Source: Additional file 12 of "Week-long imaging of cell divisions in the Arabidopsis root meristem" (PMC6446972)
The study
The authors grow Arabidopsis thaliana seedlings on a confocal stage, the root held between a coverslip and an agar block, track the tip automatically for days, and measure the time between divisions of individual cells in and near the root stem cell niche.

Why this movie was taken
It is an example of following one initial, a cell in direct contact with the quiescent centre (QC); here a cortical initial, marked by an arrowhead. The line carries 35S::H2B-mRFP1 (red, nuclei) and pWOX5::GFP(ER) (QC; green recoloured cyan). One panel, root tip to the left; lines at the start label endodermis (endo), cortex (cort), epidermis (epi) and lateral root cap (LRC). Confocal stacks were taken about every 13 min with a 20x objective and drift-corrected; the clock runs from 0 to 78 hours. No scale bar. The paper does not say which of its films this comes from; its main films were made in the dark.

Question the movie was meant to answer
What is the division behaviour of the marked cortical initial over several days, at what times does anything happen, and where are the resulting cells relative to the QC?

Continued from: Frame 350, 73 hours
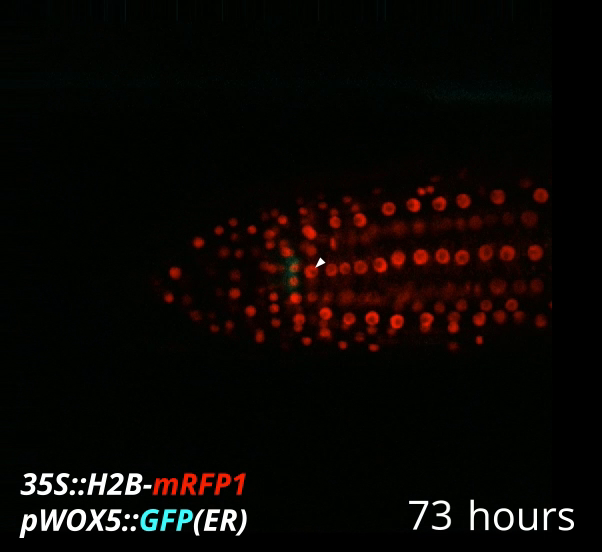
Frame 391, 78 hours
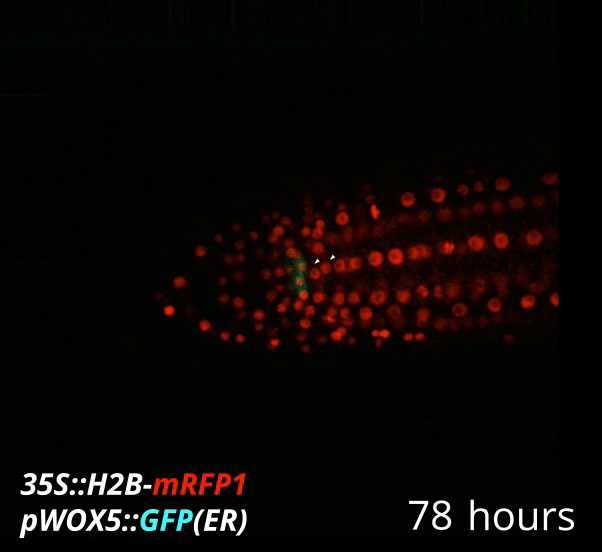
The marked cortical initial divides again between 75 and 76 hours, ending a cycle of about 75 hours. Its nucleus is large and bright at 73–75 hours, fitting G2, then condenses into a metaphase plate set across the root axis, and the next stack shows two close daughter nuclei. The plate makes this a transverse division. The rootward daughter keeps its place against the QC, while the other sits one cell shootward, repeating the outcome at the start. Neither shows evident WOX5 signal, and the QC shows no convincing division.

During this one cycle the displaced sister's lineage probably reached four cells, with no visible lengthwise division. The initial thus acts as a slow source while its displaced descendants do the amplifying. Just beyond those four, one cell becomes a close pair by 76 hours, and its shootward neighbour has condensed chromatin at 78.

The clock then holds at 78 hours, so the unchanging condensed figures do not mean mitotic arrest.

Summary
The root meristem pairs slow initials at the quiescent centre (QC) with faster amplification in displaced cells. The marked cortical initial divided by the first new stack, about 15 minutes in, apparently transversely, leaving one daughter at the QC and one shootward. The QC-side daughter then kept a single uncondensed nucleus stack after stack and divided again between 75 and 76 hours, with a metaphase plate across the root axis.

Meanwhile its displaced sister divided at 40 hours. The sister's daughters divided at 63 hours (the farther) and 70 (the nearer), giving four cells, all by transverse division. Files elsewhere lengthened throughout, so the initial's long interphase was not a general arrest. Other cells at or beside the QC divided while it waited, at 8, 30 and 45 hours and probably at 66, so each initial seems to keep its own timing. The WOX5 reporter persisted in the QC, weaker in later views, and I saw no convincing QC division.

Later views show fewer stele nuclei and clear files crossing the former stele region, so the section had probably moved toward the root's flank. Some files I called stele or its border may be cortex, and QC brightness is unreliable.

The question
The movie answers the timing clearly for this cell, and the rest partly. The marked initial divided twice: in the first quarter hour, and between 75 and 76 hours, a cycle of about 75 hours. After each division the rootward daughter kept apparent QC contact and its sister lay one cell shootward. The first two stacks show the first division; the single marked nucleus at 4, 21 and 43 hours shows the wait; the plate at 75 hours and the paired arrowheads from 76 mark the second. Walls are unlabelled, so direct contact is inferred, and no plate was caught at the first division. One complete cycle in one cell gives no typical rate.

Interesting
First, cycles seemed to shorten with displacement: about 75 hours at the QC, 40 for the sister, then about 30 for its nearer daughter and 23 for the farther. In the study's companion film of an endodermal cell starting at position 3, I measured about 23 hours between two divisions, which fits. S-phase labelling elsewhere found that stem cells divide half as often as transit-amplifying cells, and QC cells half as often again (PMC3841101). Fading QC restraint, inherited timing or gradual change in the root could each explain it. I am moderately sure, since the sister lineage was unmarked. Tracking many lineages in full stacks would help; ablating the QC is a harder test, because cortical initials then skip the transverse division and divide lengthwise (reviewed in PMC10685261).

Second, the displaced lineage showed no lengthwise division. Cortex and endodermis may already have had separate initials here, or that division may be delayed. Confidence is low: in a section along the root's flank, such daughters would lie one above the other, and nuclei from two files or depths do overlap just beyond the sister at 27–40 hours. A membrane marker with resliced stacks, plus SCARECROW and cortex reporters, would test this.

Third, neighbouring cells divided in clusters. Counting the initial as one, cells seven, four, six and five divided at 56, 59, 60 and 62 hours, followed by three, two and one at 63, 70 and 75. The first four are out of spatial order, which shared ancestry could explain better than a travelling signal; the last three approach the QC, as longer cycles near it would predict. I am moderately sure of the clustering, less of its cause. Comparing sisters with equally close non-sisters, using an S-phase reporter such as PCNA, would distinguish them.

